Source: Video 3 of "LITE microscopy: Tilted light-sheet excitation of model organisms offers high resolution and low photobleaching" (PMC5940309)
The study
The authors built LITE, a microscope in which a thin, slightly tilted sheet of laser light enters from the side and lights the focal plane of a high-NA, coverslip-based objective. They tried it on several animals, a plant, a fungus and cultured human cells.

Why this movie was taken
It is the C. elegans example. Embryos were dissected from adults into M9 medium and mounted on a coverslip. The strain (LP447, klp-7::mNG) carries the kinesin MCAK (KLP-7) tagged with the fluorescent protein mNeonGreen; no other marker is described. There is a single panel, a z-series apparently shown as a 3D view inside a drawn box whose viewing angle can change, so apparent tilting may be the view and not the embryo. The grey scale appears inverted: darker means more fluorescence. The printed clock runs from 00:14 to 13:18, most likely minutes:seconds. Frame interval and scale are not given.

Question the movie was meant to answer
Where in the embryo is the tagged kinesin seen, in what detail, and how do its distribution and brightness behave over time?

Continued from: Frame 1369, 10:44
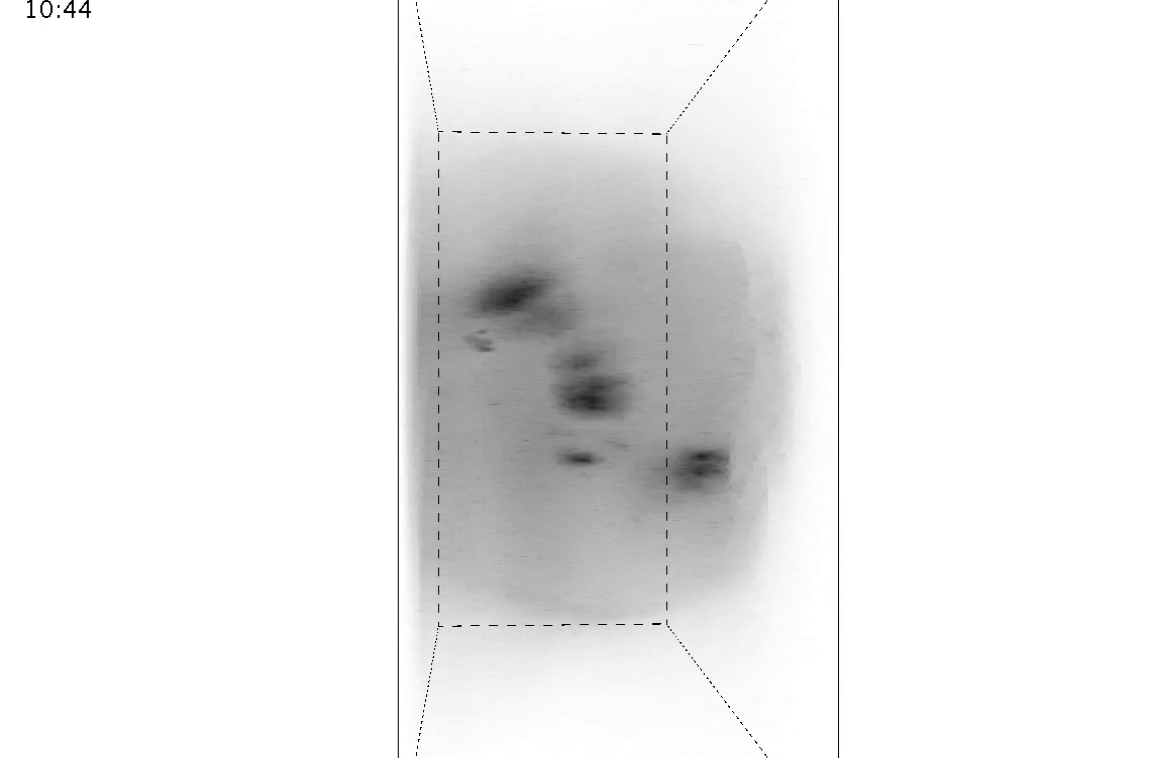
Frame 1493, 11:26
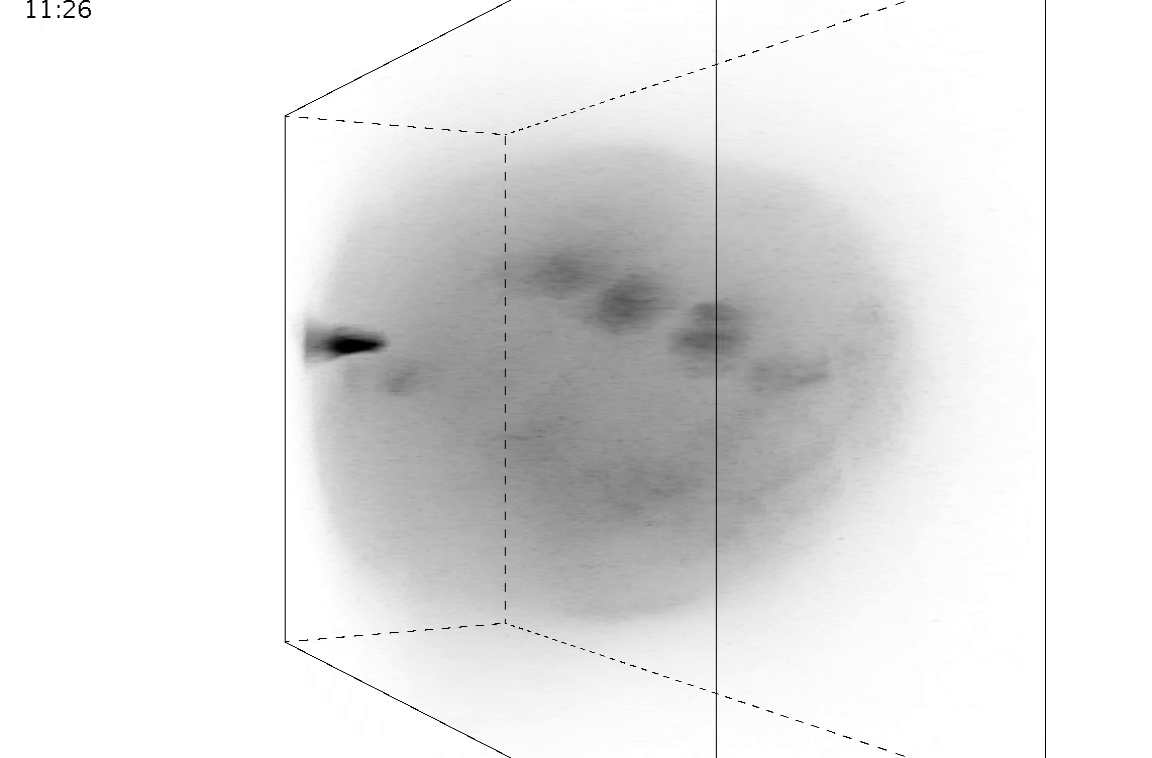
P1 is in anaphase with its whole spindle now in view. By 10:58 its KLP-7 resolves into four bodies in a row, best read as pole, sister set, sister set, pole, and this order holds through 11:26. The two inner sets are clearly apart. The turning view unfolds the embryo's length, so it exaggerates their growing gap. The row is only moderately oblique to the long axis, and the posterior pole now moves little between volumes, so the rocking is dying away.

Both poles fade and broaden until the sets outshine them. This resembles AB's centrosomes in late anaphase, when KLP-7 probably leaves as pericentriolar material disperses. The outer polar body darkens meanwhile, but it is emerging from behind the embryo as the view turns and its signal is near saturation, so it cannot rule out bleaching.

AB's deep mass spreads into a faint haze, which fits telophase, though its earlier return makes loss uncertain. A faint patch also holds one place just inside the anterior end and may be the centrosome of AB's anterior daughter. If so, AB's spindle now runs from anterior to mid-embryo, the skew that puts ABa ahead of ABp. No furrow is visible.

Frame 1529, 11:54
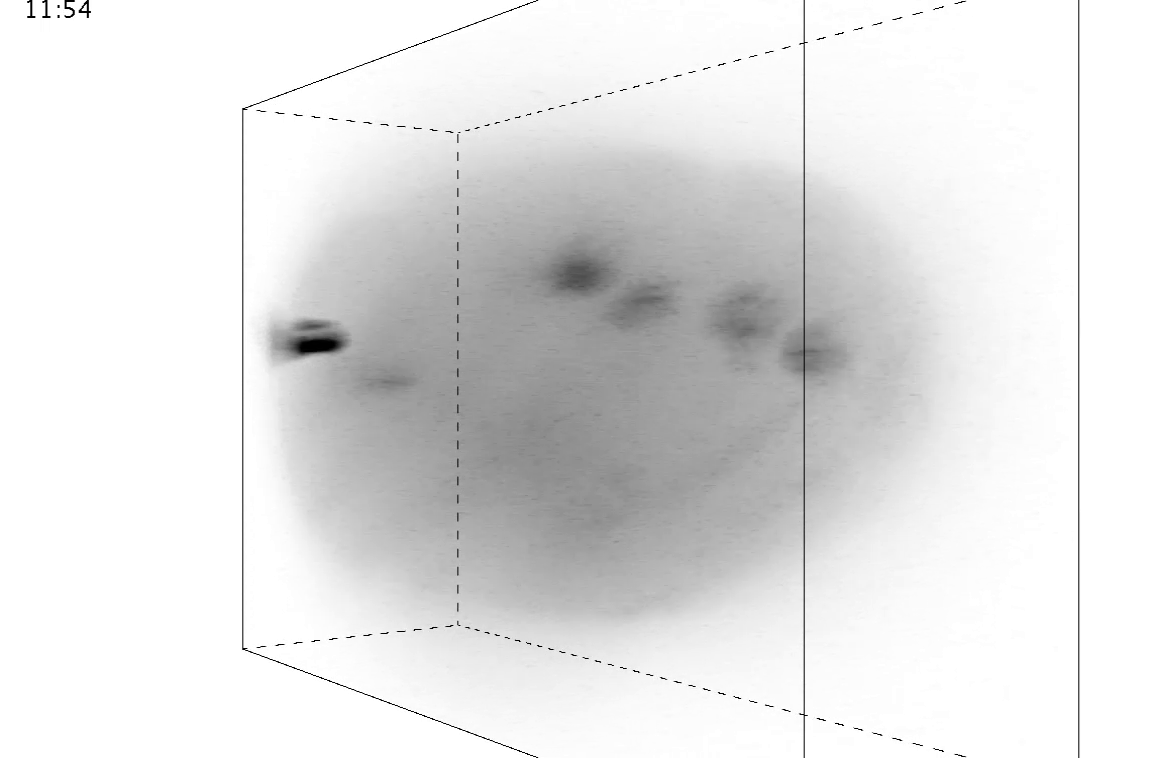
P1 is moving further through anaphase: its sister chromatid sets are parting, and each now lies nearer its own pole relative to the length of the spindle. The row of pole, set, set, pole persists. The gap between the sets takes a growing share of that row at 11:40 and again by 11:54. Corrected for the view by parallax, the gap grows by about a tenth between 11:40 and 11:54 while the poles stay the same distance apart, although tilt and depth sampling limit precision. As in AB earlier, shortening kinetochore fibres or poles broadening toward the chromosomes could explain it.

KLP-7 signal weakens on both sets, which become mottled, while the anterior pole turns compact and dark by 11:54. The poles outshine the sets again, so the fade at 11:26 was not lasting centrosome disassembly. Loss of kinetochore KLP-7 would fit late anaphase, but the faint patch just inside the anterior end, probably the centrosome of AB's anterior daughter, also fades and returns, so sampling remains possible.

The rest of AB's region shows only haze. A faint oblique line there could be a cell boundary or a shadow; no furrow is evident.

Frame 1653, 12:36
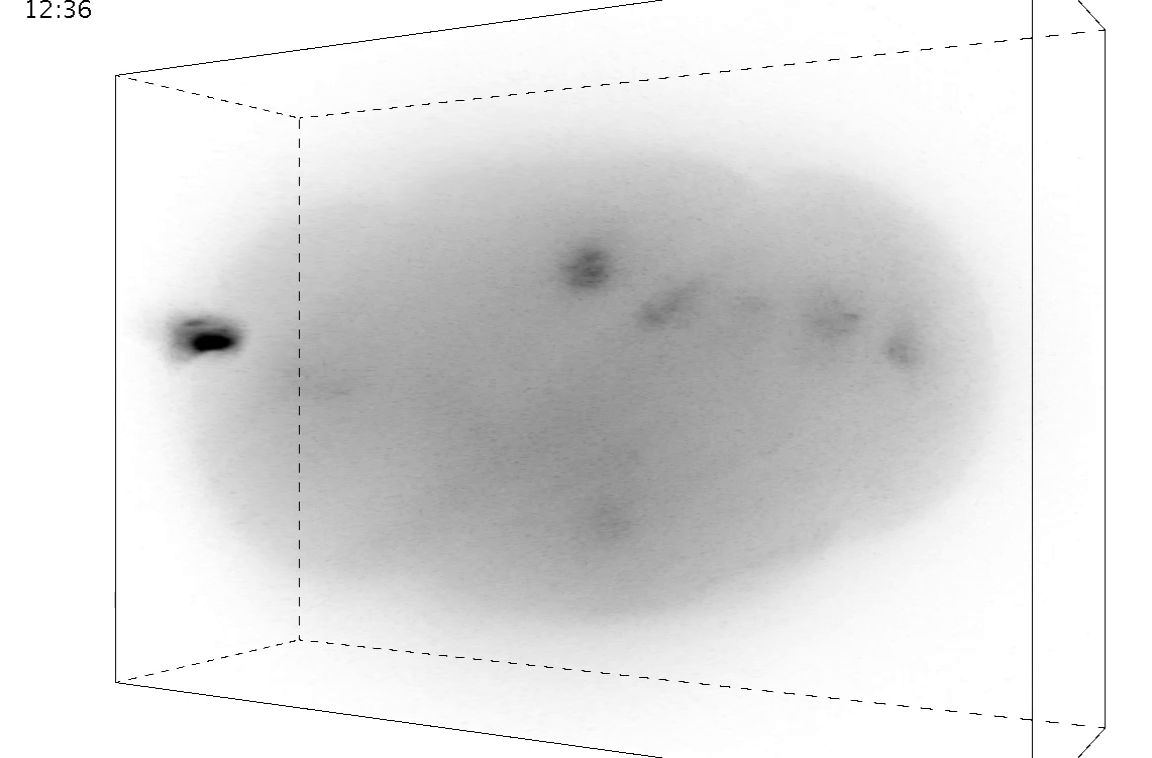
P1 is in late anaphase and has probably begun cytokinesis. A notch in the upper surface becomes clear by 12:36, level with the gap between its KLP-7-marked sister sets, where spindle signals should place a furrow. A shallow dip is already there at 11:54, so my "no furrow" reading then was probably too strong. The turning view helps reveal it, however, and no membrane crosses the cell, so ingression is unproven.

The gap between sets takes a modestly larger share of the spindle, while the poles move apart only a few per cent, so pole separation is nearly finished. A faint KLP-7 spot appears between the sets at 12:22–12:36, almost exactly midway, perhaps on the central spindle; in other work KLP-7 reaches the midzone in late anaphase of meiosis II (PMC4500558). The sets and the posterior pole fade, which suits KLP-7 release at mitotic exit. The outer polar body stays intense but is near saturation, so it says little about bleaching.

A faint patch persisting on the lower side from 12:08 could be AB's posterior daughter.

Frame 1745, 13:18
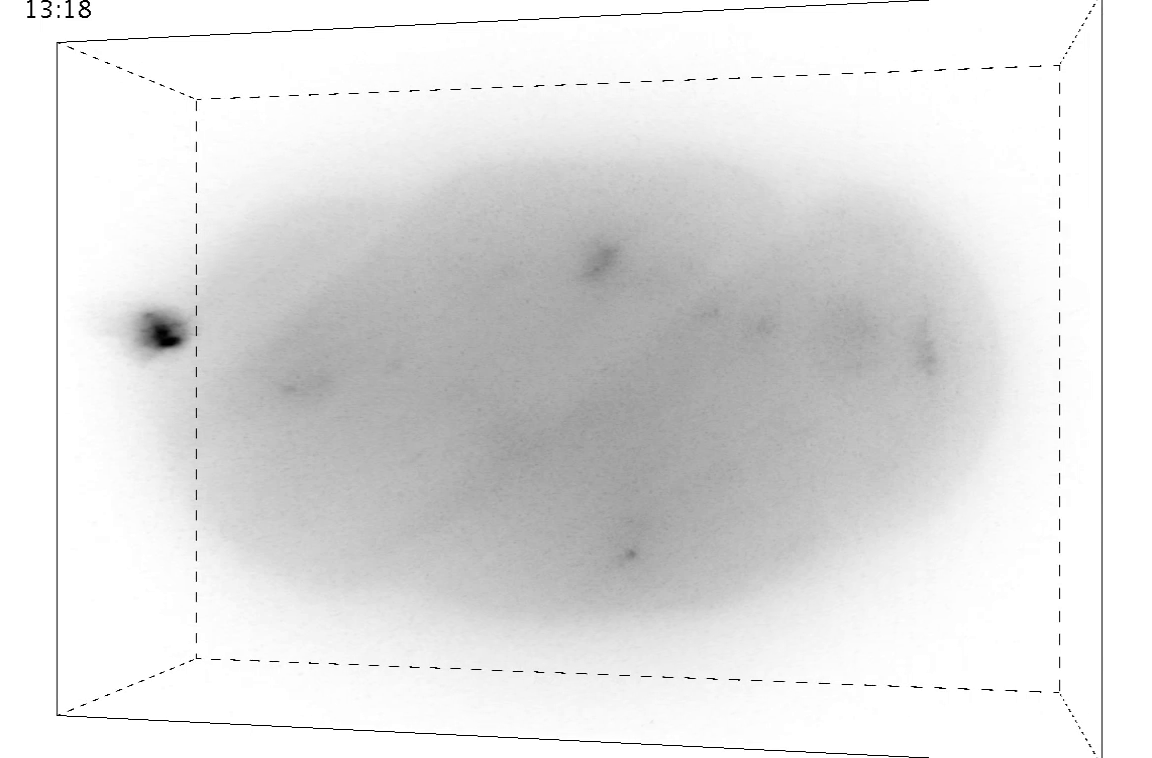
P1 has probably entered telophase and is releasing KLP-7 while its furrow deepens. The sister sets fade through 13:04. By 13:18 the anterior set has dwindled to small points, and the posterior one has become a round, even haze, perhaps a nucleus reforming for P2. A faint spot midway between the set positions persists, still compatible with central-spindle KLP-7. The posterior pole becomes a thin streak across the spindle axis. In other work, cortical pulling flattens posterior centrosomes into such discs.

The upper notch is sharper, and a second notch now shows further anterior on the same side. This lobed outline is the best sign that the four-cell arrangement is forming. Faint oblique lines meet both notches, but they run much as the light-sheet streaks did at the start, when one also met a notch, so they may be shadows rather than cell boundaries. Complete cytokinesis is not shown.

A faint anterior patch, in place since about 11:00, and a sharp lower point may belong to AB's daughters, though the lower one comes and goes. The cytoplasm pales by only about a tenth over this interval while P1's anterior pole loses about a third of its contrast, so bleaching alone does not explain P1's fade.

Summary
KLP-7 (MCAK) sits in a cytoplasmic pool and is probably recruited to centrosomes and chromosomes during mitosis, where other work shows it trims microtubule ends. The embryo passes through the divisions of AB and P1, cells I inferred from position and timing. Both already have two centrosome-like foci within the first minute. AB's separate further, strengthen by 01:52 and send out astral rays. KLP-7 clusters appear between them by 05:08, when the nuclear envelope has probably opened, gather into a band by 06:04 and split into two sets by 07:14. The sets first part mainly with the poles, then close on the poles by 07:56, as in the KLP-7-driven anaphase A reported for worm embryos (PMC12621997). From 08:10 AB's spindle lengthens and swings in depth. P1 follows: its centrosomes turn onto the long axis between about 02:48 and 04:26, clusters appear at 07:00 and form a band by 07:56, the spindle lengthens abruptly from 09:20 and rocks, and two parted sets are seen from 10:44. Signal then falls from P1's poles and chromosomes. By 13:18 P1 is probably in telophase, with a furrow notch and a lobed outline, though complete cytokinesis is not shown. P1 trails AB by about two minutes both at first clusters and at spindle elongation. Rocking suggests cortical pulling, but no motor or microtubule is labelled.

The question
Partly answered. Localisation is clear: cytoplasm throughout, polar bodies, centrosome-like foci with astral rays (01:52) and chromosome-like clusters. Detail is good in flat views: beads and short curved lines at 06:04, a beaded plate with a paler centre at 07:00, and both mitotic stages side by side at 07:56. It is poor in end-on views (04:12, 10:16), where bodies stretch and overlap and the outer polar body shows through beside P1's spindle. The redistribution over time is also clear, with two parting sets at 07:14–07:28 and dispersal by 13:18. Brightness is answered only qualitatively. Foci swing between volumes, probably because sampled planes are widely spaced, the brightest bodies are saturated, and the cytoplasm is about 30–40 per cent paler at the end than at the start in nearly the same view, so bleaching probably contributes. Centrosome and kinetochore identities lack a second marker.

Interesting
1. P1's posterior pole rocks in anaphase. Between 09:34 and 10:16 it jumps from side to side by about a tenth to a seventh of the embryo's length at every new volume, then settles by 11:26, while the outer polar body stays put. My confidence is high for the swings and low for their period, because 14-second sampling is too coarse. Test: image one plane every second with a centrosome marker, with and without GPR-1/2 or dynein.

2. AB reorients inside the eggshell during its division. From 07:56 its spindle swings in depth, and the inner polar body travels over the cell and probably inward, while the outer one stays fixed. Ring-driven rotation of AB is known in other work (PMC11194556). My confidence is moderate, since no membrane is labelled and the inner polar body is lost for one volume. Test: add membrane and myosin markers and follow both polar bodies.

3. P1's posterior centrosome ends as a thin streak across the spindle axis (13:18), while the anterior focus is more compact. Stronger posterior cortical pulling could flatten it. My confidence is moderate. Test: image pericentriolar material after depleting GPR-1/2 or dynein.

